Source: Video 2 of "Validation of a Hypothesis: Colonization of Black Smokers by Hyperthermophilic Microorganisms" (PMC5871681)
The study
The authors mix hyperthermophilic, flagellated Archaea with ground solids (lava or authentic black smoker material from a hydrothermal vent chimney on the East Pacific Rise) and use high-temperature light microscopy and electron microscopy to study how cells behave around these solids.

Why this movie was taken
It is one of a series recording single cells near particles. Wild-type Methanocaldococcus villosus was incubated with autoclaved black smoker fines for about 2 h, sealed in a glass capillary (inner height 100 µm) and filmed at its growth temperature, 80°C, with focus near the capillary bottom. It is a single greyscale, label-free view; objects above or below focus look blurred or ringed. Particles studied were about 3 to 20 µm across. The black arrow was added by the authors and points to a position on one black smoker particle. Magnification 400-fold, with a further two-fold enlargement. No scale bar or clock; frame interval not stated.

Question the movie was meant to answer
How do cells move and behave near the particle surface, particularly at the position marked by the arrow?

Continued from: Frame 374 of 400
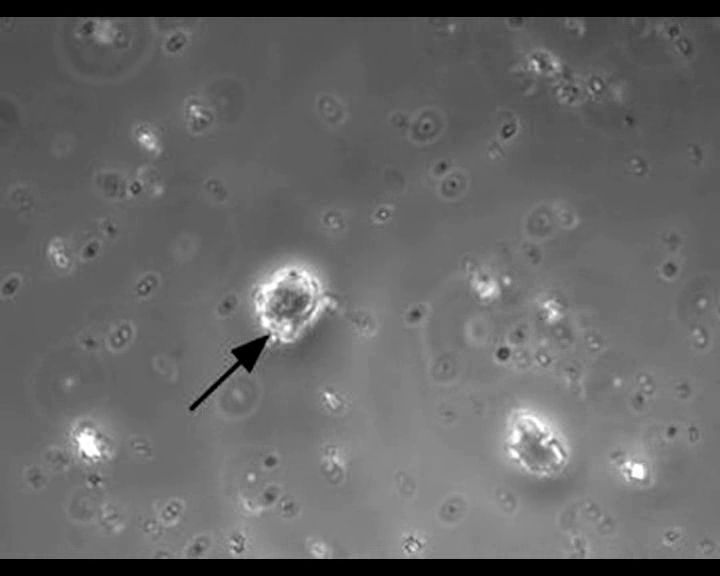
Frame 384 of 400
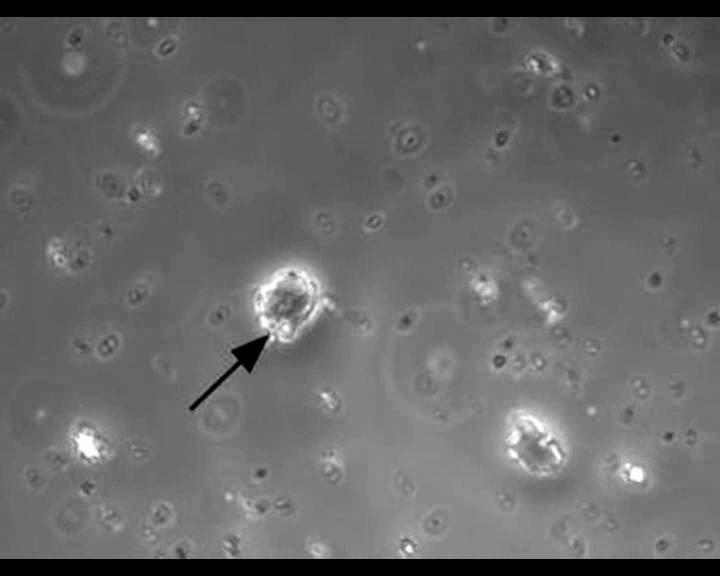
The current stalls, creeps a little farther the old way, then turns abruptly and sweeps cells and fines outward past the arrow tip. Strongly blurred bodies higher up move several times farther than compact ones near the floor, while the grains stay still, so the fluid moves rather than the specimen. The turn builds up within a few frames and then persists, which is sudden for slow convection; a disturbance of the capillary is possible.

This gives a better test of adhesion than the last interval: the cell at the arrow tip keeps its place against outward flow, as expected if archaella hold it to the rim. In contrast, the dark body that had crept toward the arrowed grain retreats with the drift, supporting passive delivery.

Beside a fragment near the unmarked grain, a blurred body moves away while its neighbours nearly stall, then turns back. If it is one object, it may be a cell swimming above focus.

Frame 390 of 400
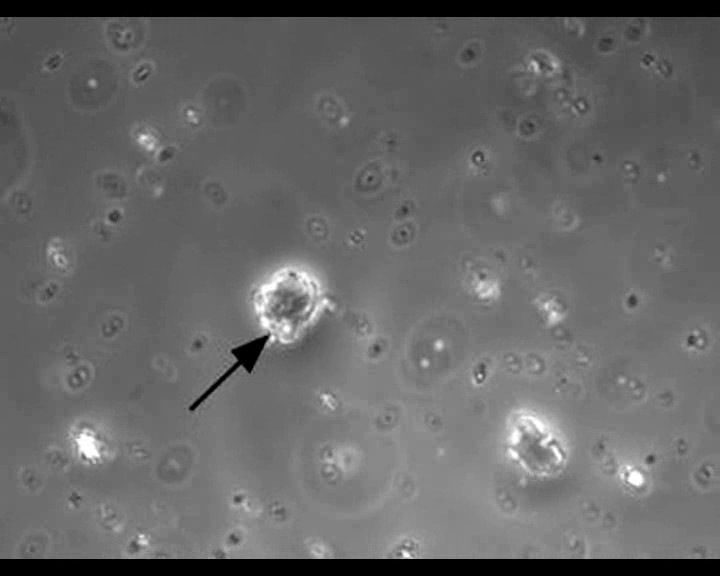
The outward current continues without pause, and the cell at the arrow tip still does not yield to it, which extends the previous test of retention. Compact dark bodies near the floor are carried along the shared path, one of them close beside the arrowed grain, and blurred bodies higher up go two to four times farther. Against this, the arrowed cell stays at the rim, as expected if archaella hold it there.

Between the grains, two bright, out-of-focus spots emerge from beside the fragments and travel with the flow. One keeps an even pace while the other advances quickly, slows, then speeds up. That could be a cell swimming weakly above focus, but changing depth in sheared flow could also explain it.

The small dark body and its larger neighbour drift the same way, but the gap between them closes until they overlap. Changing spacing fits two separate bodies at different depths better than a joined or dividing pair.

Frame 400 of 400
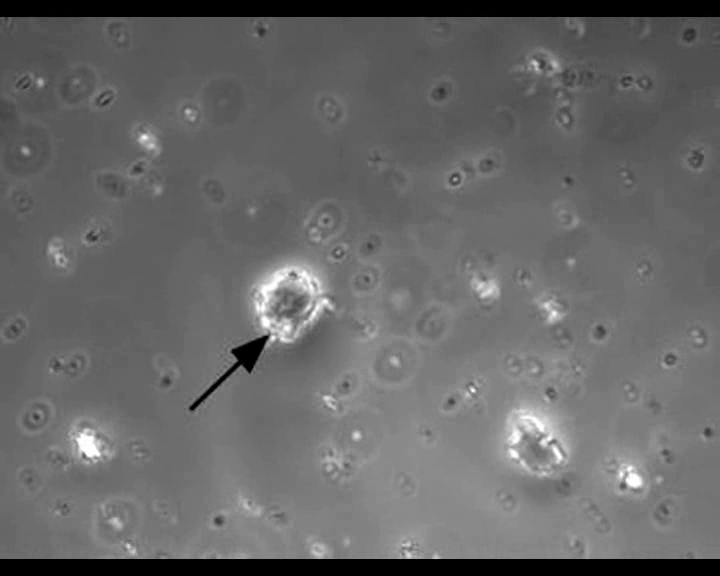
The outward current slows toward the end of the movie, and the cell at the arrow tip still holds while compact bodies near the floor drift away, decelerating together. It swam in, stopped, and has stayed put through outward flow, a reversal and outward flow again, so it is most simply a cell gripping the mineral rim with its archaella. The movie does not resolve the filaments, so the grip itself is inferred.

One bright-centred body between the grains breaks from the drift. It stalls, veers sideways and finally moves slightly upstream while the bright spot beside it continues outward. That supports weak swimming above focus, although it could be stirred by local flow.

Closer to the unmarked grain, the small dark body and its larger neighbour pass through full overlap and then come apart along the flow, one staying dark and the other turning into a barred, flickering shape that nearly stops. Crossing and separating like this argues against a dividing pair. The barred one may be a cell jittering on a tether, but drag near the floor could also slow it.

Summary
*Methanocaldococcus villosus* uses archaella both to swim and, from other work, to adhere [PMC4187195], so a vent cell could search for and hold a mineral surface. Here, most small bodies that could be followed, cells or fines, behave as passive cargo. A current carries them past stationary grains, faster higher up than near the floor, and most close contacts come apart. It surges around frames 99–110, fades by about 145 and reverses. It swings back outward from about 256, reverses again from about 320 and turns sharply outward at about 382.

One cell breaks from this pattern. It leaves the upper flank of the arrowed grain at about frame 172, returns, passes around the grain within its halo and emerges on the far side by about 231. From 256 it zigzags back beneath the grain, about a body length per frame, and reaches the arrow tip at 275–277. There it stops and stays to frame 400 while neighbours drift past in both directions. Archaellar attachment is the likely explanation, but the filaments are not resolved. The frame interval is unknown, so speeds cannot be given.

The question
The movie shows one cell searching near the particle and then adhering at the arrowed position. Most other cells or fines drift past without capture. The approach (frames 256–277) can be followed frame by frame and includes repeated turns toward and away from the mineral, across the current. Identity with the body seen earlier around the grain (172–231) is less certain, because it is lost in the halo for about a dozen frames. After arrival the cell hardly moves, and the best evidence for adhesion is its resistance to outward flow in frames 277–297 and 382–400; frames 320–380 show persistence but are a weaker test, because flow presses inward. A mineral point does not explain it: at the same focus, no lasting bright point was there before the cell arrived. Another small body that came and went at this site (frames 114–275) only followed the current.

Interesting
1. Few bodies swim visibly, even at growth temperature, whereas the authors' movie of free-swimming cells of this species shows many long runs. Many cells may be short of hydrogen, damaged or attached, or many bodies may be mineral fines. I am fairly sure that drift dominates, but not why. A DNA or membrane stain, fresh hydrogen and faster recording would separate these.

2. Many ringed bodies stay fixed on or near the glass through flow reversals. If they are cells, glass may compete with mineral for adhesion. Their immobility is clear, their identity is not. Counting stained cells retained on glass and mineral under controlled flow, with an archaella-deficient strain if available, would test this.

3. The arrested cell is as still as the mineral, while a barred, flickering body lingers between frames 121 and 171 and a similar one nearly stops against the flow at 400. The first may be bound by several archaella and the others jittering on one tether, an intermediate between swimming and firm attachment. Confidence is low, since optics or drag near the floor could explain the flicker. High-speed tracking followed by electron microscopy of the same cells would help.

